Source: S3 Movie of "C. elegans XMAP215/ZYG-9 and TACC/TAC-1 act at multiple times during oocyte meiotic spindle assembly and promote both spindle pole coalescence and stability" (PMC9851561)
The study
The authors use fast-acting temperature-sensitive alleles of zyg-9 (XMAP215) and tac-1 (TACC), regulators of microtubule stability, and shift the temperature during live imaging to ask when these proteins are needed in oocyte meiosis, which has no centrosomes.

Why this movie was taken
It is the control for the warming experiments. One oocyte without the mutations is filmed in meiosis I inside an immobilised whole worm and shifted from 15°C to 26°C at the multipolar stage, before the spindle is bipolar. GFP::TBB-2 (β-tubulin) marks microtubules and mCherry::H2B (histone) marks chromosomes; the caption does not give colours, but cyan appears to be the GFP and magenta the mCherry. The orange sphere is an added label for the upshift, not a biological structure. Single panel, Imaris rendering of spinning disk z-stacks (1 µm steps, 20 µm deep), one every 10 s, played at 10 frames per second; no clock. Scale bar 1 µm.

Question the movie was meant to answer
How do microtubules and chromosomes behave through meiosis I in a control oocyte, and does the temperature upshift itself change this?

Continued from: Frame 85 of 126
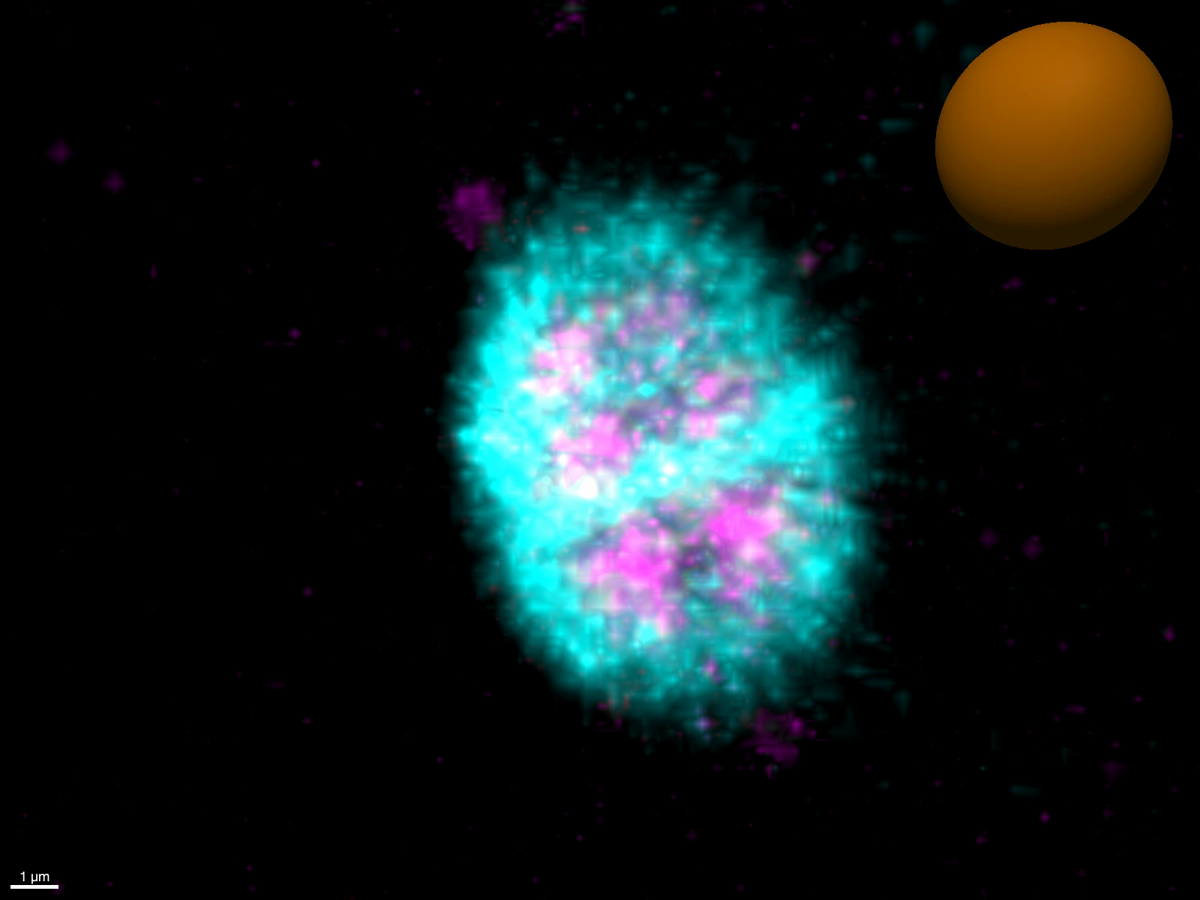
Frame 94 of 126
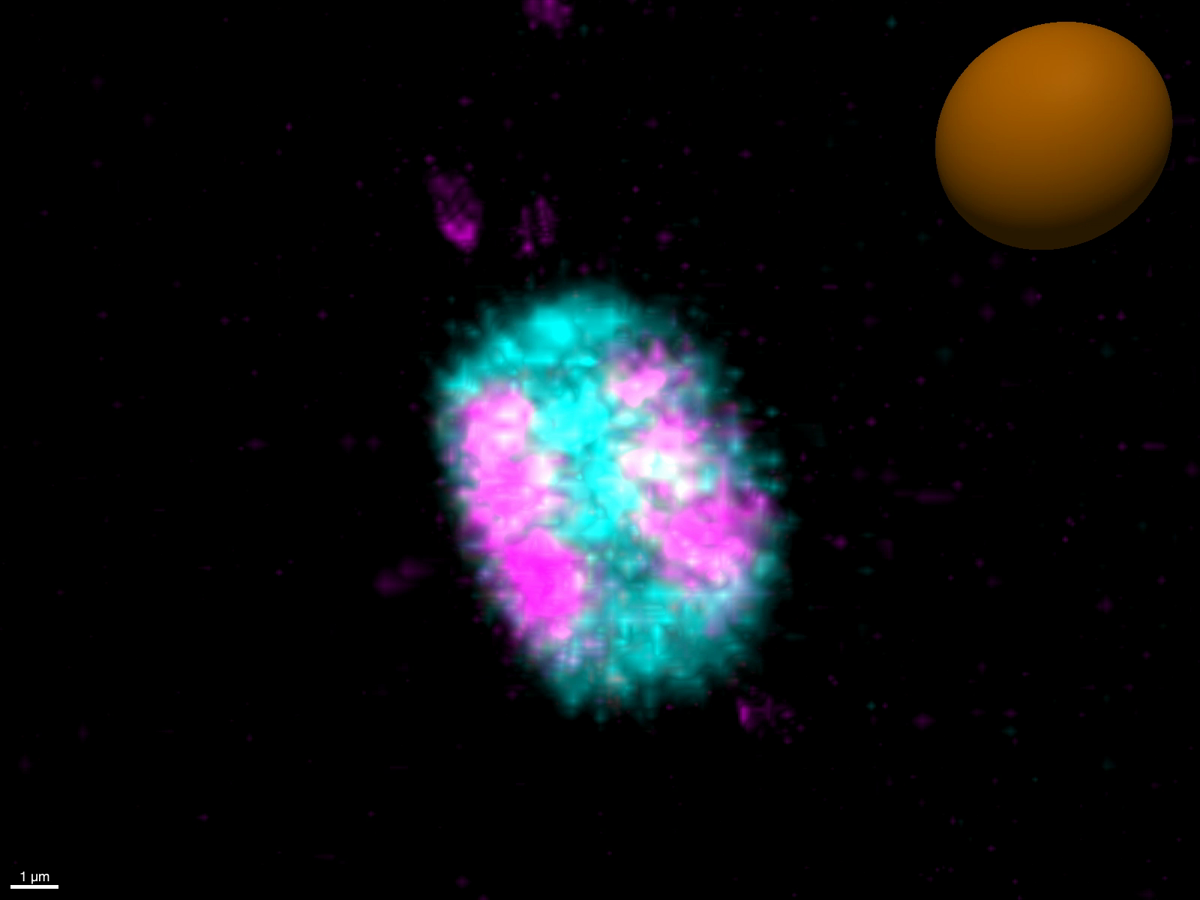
The oocyte has entered anaphase I: its homologs have separated into two opposing sets. For the first 40-50 s the paired lobes held at about 2.3-2.5 µm apart, and the gap between them sometimes blurred, so the homologs were still together on the short spindle. From about 900 s the spacing rises steadily, the gap clears, and the mCherry::H2B masses join into two roughly parallel arrays with centres about 3.3 µm apart by 930 s. Anaphase therefore starts near 890-900 s, when separase is expected to cleave the cohesin that holds homologs together. I cannot count six chromosomes in each set.

The spindle's microtubules reorganise too. GFP::TBB-2 fades on the poleward sides, until chromatin lies almost at the spindle's edges, and the pole-to-pole band gives way to tubulin between the sets. The array narrows from about 8.5 to 7 µm along the segregation axis, so the chromosomes separate without spindle elongation. This fits anaphase A with shrinking poles; in other work on these oocytes, central microtubules then help push the sets apart.

Over eleven minutes into labelled warming, the upshift has not prevented segregation.

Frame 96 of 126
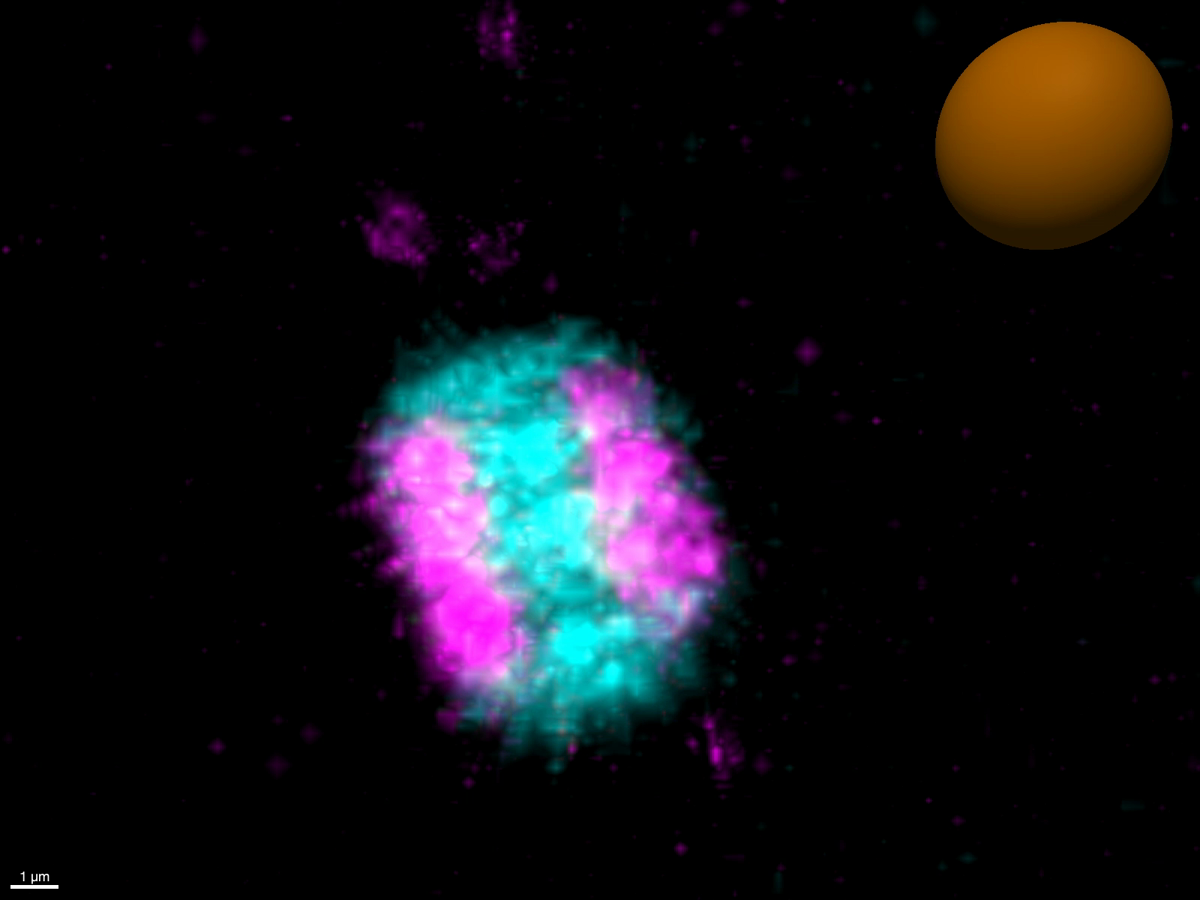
The oocyte is continuing anaphase I, and the two homolog sets move slightly farther apart as microtubules remain concentrated between them. The centres of the mCherry::H2B arrays go from about 3.5 to 4 µm apart over 20 s, a small step but in the direction of the earlier trend. The set that had looked broken becomes a nearly continuous array within 10 s, so its homologs are probably moving as a group, though a change in depth or view could also fill it in.

GFP::TBB-2 thins further on the poleward sides, most clearly outside the more compact set, where chromatin now forms the spindle's edge. The span along the segregation axis stays near 7 µm, so the chromosomes are taking up space vacated by the poles. Tubulin between the sets is now more prominent, consistent with a developing central spindle that could push on their inner faces, although neither force nor sliding is visible here.

Most of the roughly 1 µm drift is shared with outside histone bodies and is not segregation.

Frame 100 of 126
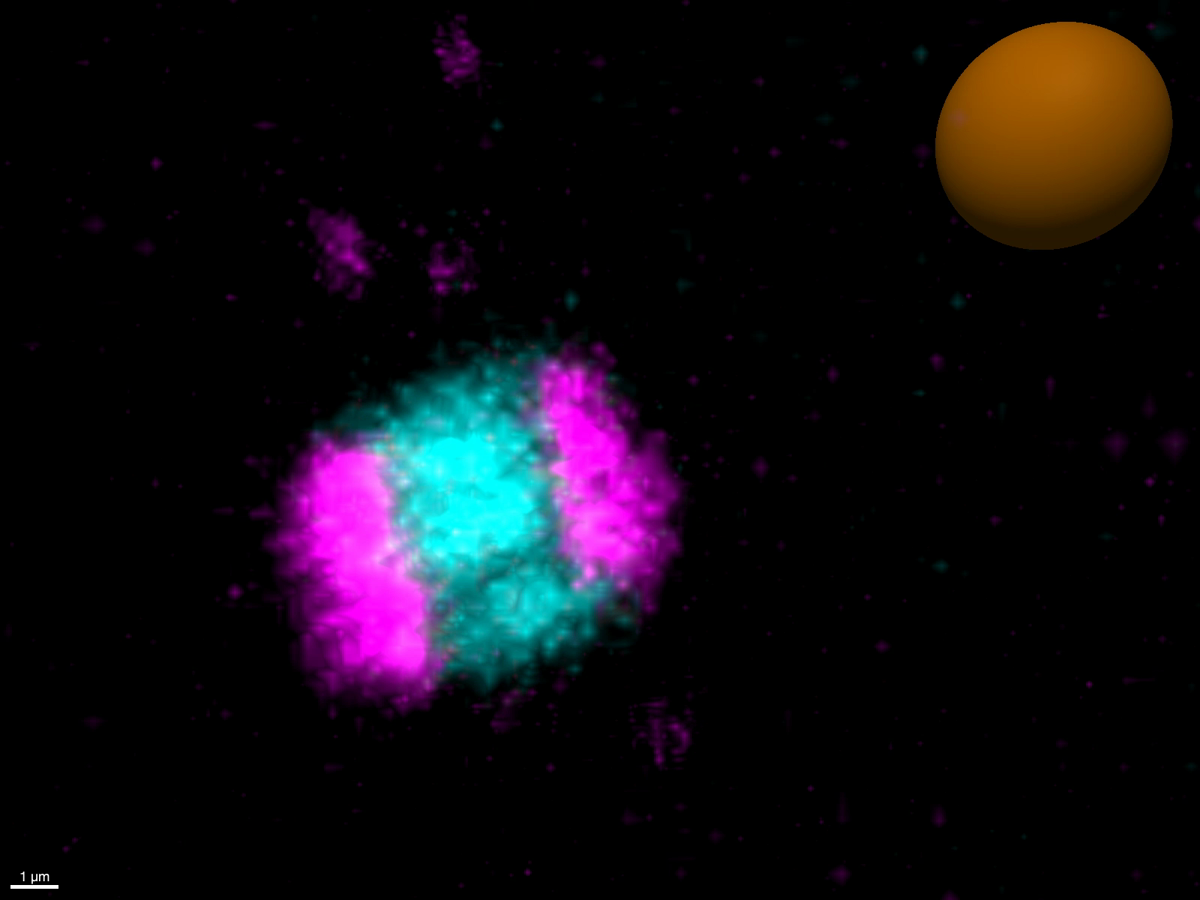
The oocyte is now probably elongating its spindle, shifting from anaphase A toward anaphase B. The homolog sets move steadily apart over 40 s, with mCherry::H2B centres going from just over 4 to about 5.5 µm. Their outer span, near 7 µm until now, reaches a little over 8 µm. Since GFP::TBB-2 is almost absent beyond the chromatin, this extra length comes from the region between the sets, whose chromatin-free gap widens by about 1 µm. Growing or sliding central microtubules could supply it, pushing on the inner chromosome faces as proposed from other work on these oocytes. A spindle tilting into the plane would also widen the gap, though the steady trend favours real separation.

The microtubule array narrows across the axis from about 9 to 7 µm, and its bright patches merge into one main mass beside a dimmer zone, consistent with central-spindle bundling. Anaphase thus continues past twelve minutes of labelled warming.

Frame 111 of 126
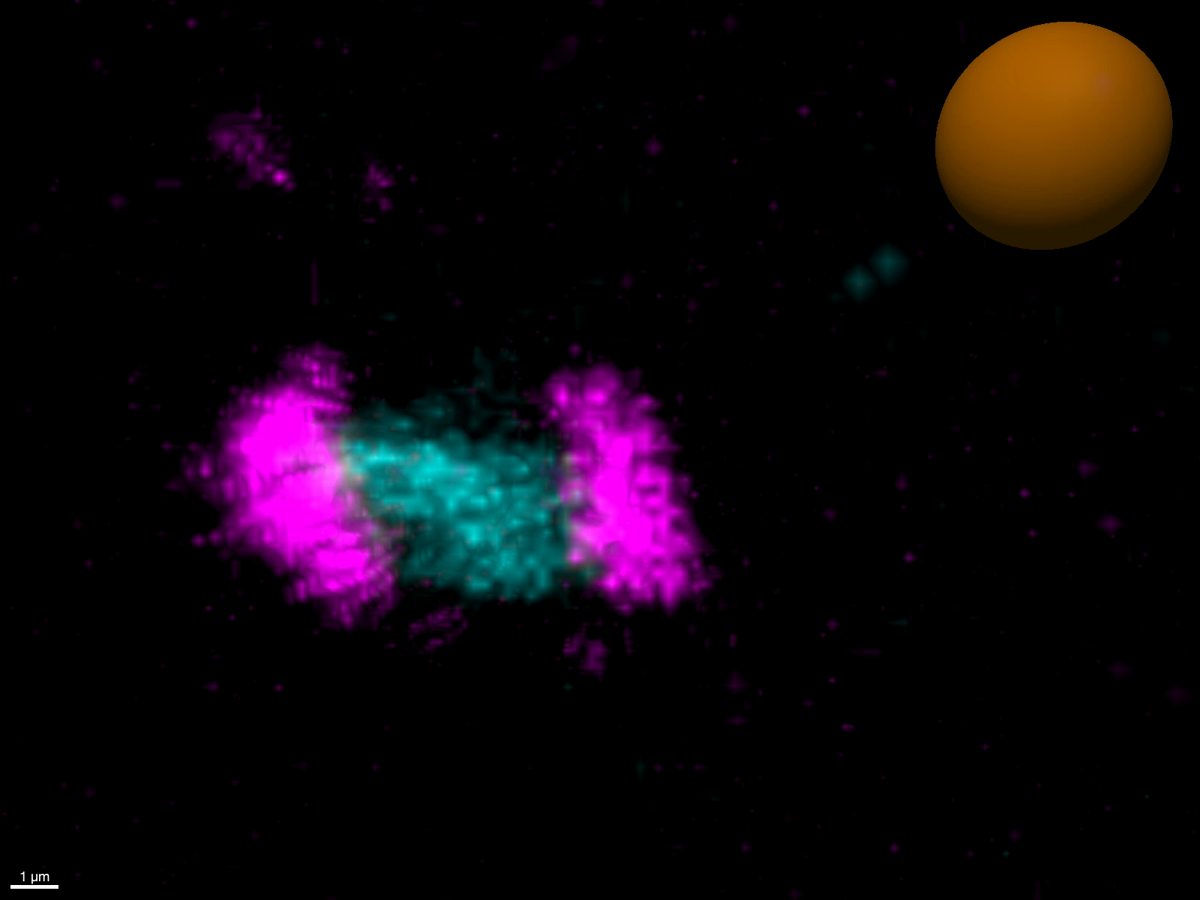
The oocyte is continuing anaphase B-like elongation, separating its homolog sets with microtubules now confined between them. The mCherry::H2B centres go from just over 5 to about 6.5 µm apart in the first 40 s, then slow and stay at about 6.5-7 µm. The plates and the spacing of the outside histone bodies also look larger in some frames, so brief jumps in separation come partly from a change in depth, but the overall increase exceeds it. The outer span grows from about 8 to 9.5 µm. This supports the earlier reading of elongation.

The central GFP::TBB-2 array narrows from about 7 to just over 4 µm and dims. Histone also dims briefly but recovers more fully, so depth alone does not explain the tubulin loss. Microtubules are probably being bundled and partly disassembled, though bleaching could contribute.

The spindle axis first tips about 10° one way, then swings back by nearly 30°, mostly in the last 30 s, while the line between two outside histone bodies keeps its orientation. The spindle is probably pivoting locally, but the cortex and any polar body furrow are unlabelled. One small chromatin piece beside one set is rejoined or overlapped by the end. Segregation continues after about 14 minutes of labelled warming.

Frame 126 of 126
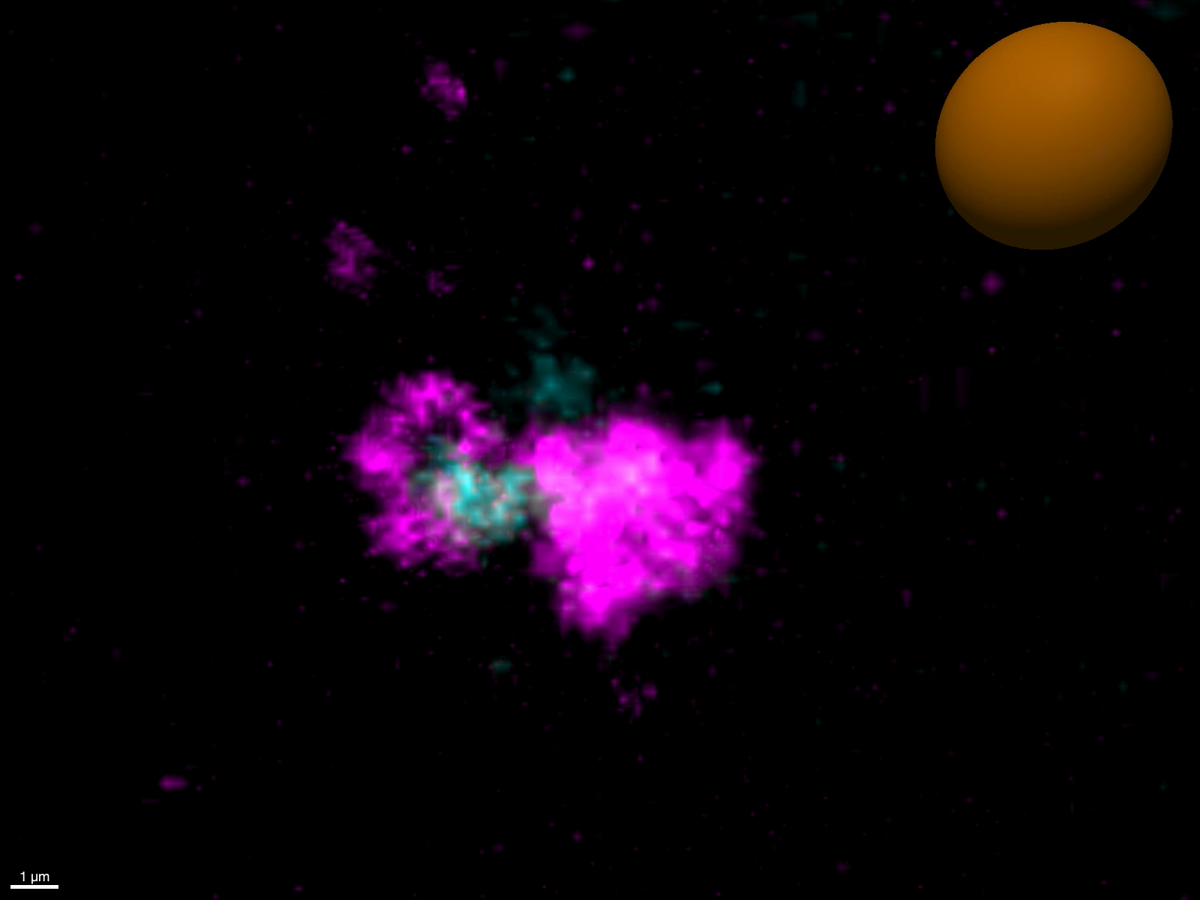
The oocyte is finishing late anaphase I, compacting its central spindle between two well-separated homolog sets. The mCherry::H2B centres reach about 8 µm apart within 50 s, extending the anaphase B-like elongation. Their apparent separation then falls to just over 4 µm, but both plate-like arrays broaden into rounder faces and one opens into a ring with tubulin visible inside it. The spindle is therefore probably tilting toward the viewer rather than the homologs rejoining, though some real shortening cannot be excluded.

GFP::TBB-2 narrows from just over 4 to about 2 µm across the axis and dims. Tilt does not readily explain that narrowing, so microtubules are probably being bundled and disassembled, perhaps as the polar body's contractile ring closes around them. The ring and membrane are unlabelled, so I cannot claim extrusion.

After more than 16 minutes of labelled warming, this control has assembled a bipolar spindle and segregated homologs. The upshift alone did not block meiosis I, but without a 15°C comparison, effects on timing remain unknown.

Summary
The oocyte separates homologs with a spindle built without centrosomes: microtubules assemble around the bivalents, and their ends are then gathered into two poles. GFP::TBB-2 was diffuse for about the first minute, then formed bundles and, by 160 s, a cage around the chromosomes. At least three peripheral foci persisted to about 220 s. The upshift label appeared at 250 s. One end of the spindle was still forked at 310-340 s, and its arms merged into a single pole by 360-390 s. The bivalents moved toward the midzone and by about 820-840 s formed a broad plate seen edge-on, in two groups, with homologs facing opposite poles. The spindle was about 14-18 µm long in most views, then fell to 11-12 µm from about 670 s and to about 9 µm by 820 s. Homologs stayed 2.3-2.5 µm apart until about 890 s, then began separating and formed two sets by 930 s, as tubulin faded poleward of them and remained between them. The sets then moved from about 4 to 8 µm apart by about 1150 s, while the central microtubules narrowed and dimmed. Motors, crosslinkers and regulators such as ZYG-9 probably drive these steps, but none was labelled.

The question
The movie answers the first half clearly in outline and the second only partly. It shows a microtubule cage (frame 17), the last pole merging under labelled warming (frames 32-40), shortening (frames 66-83), bi-oriented bivalents (frames 83-90), homolog separation (frames 91-94) and spindle elongation with central microtubules (frames 96-111). The upshift therefore did not block bipolarity or segregation, and no spindle collapse followed it. Bipolarity came roughly 5 minutes after the first bundles and anaphase about 8-9 minutes later, close to or within the wide ranges reported for control oocytes at 22-23°C (300-950 s and 260-865 s; PMC7328010). A control from the same study kept at 26°C throughout passes through the same sequence. Whether warming changed speed, pole stability or alignment is unknown: this is one oocyte, with no unshifted 15°C comparison, and tilt and depth affect lengths and brightness. Polar body extrusion is not shown, because neither the membrane nor the contractile ring is labelled.

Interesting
1. The bivalents entered anaphase in two groups with a pole-to-pole band of microtubules between them (frames 83-90). Fixed oocytes in anaphase have six open channels in the microtubule array, one for each separating pair (PMC4481507), and the band may be a wall between such channels. The arrangement is fairly clear here, but the number of channels is not. Three-dimensional tracking of each bivalent with a tubulin marker, viewed end-on, would test this.

2. One homolog set looks like a ring with tubulin inside at the end (frame 126). Homologs may be arranged around a central bundle that narrows as the polar body forms, and the two groups at metaphase could be the same ring seen from the side. I have low to moderate confidence, since tilt could align separate structures. Faster imaging with membrane and contractile-ring markers, or electron tomography, could resolve it.

3. Histone bodies swept past while the spindle turned but stayed bipolar (frames 53-66). Ovulation may deform or rotate the oocyte without disrupting the spindle. The relative motion is clear; ovulation is only probable. Membrane, sperm and spermatheca markers, or mutants with delayed ovulation, would test it.

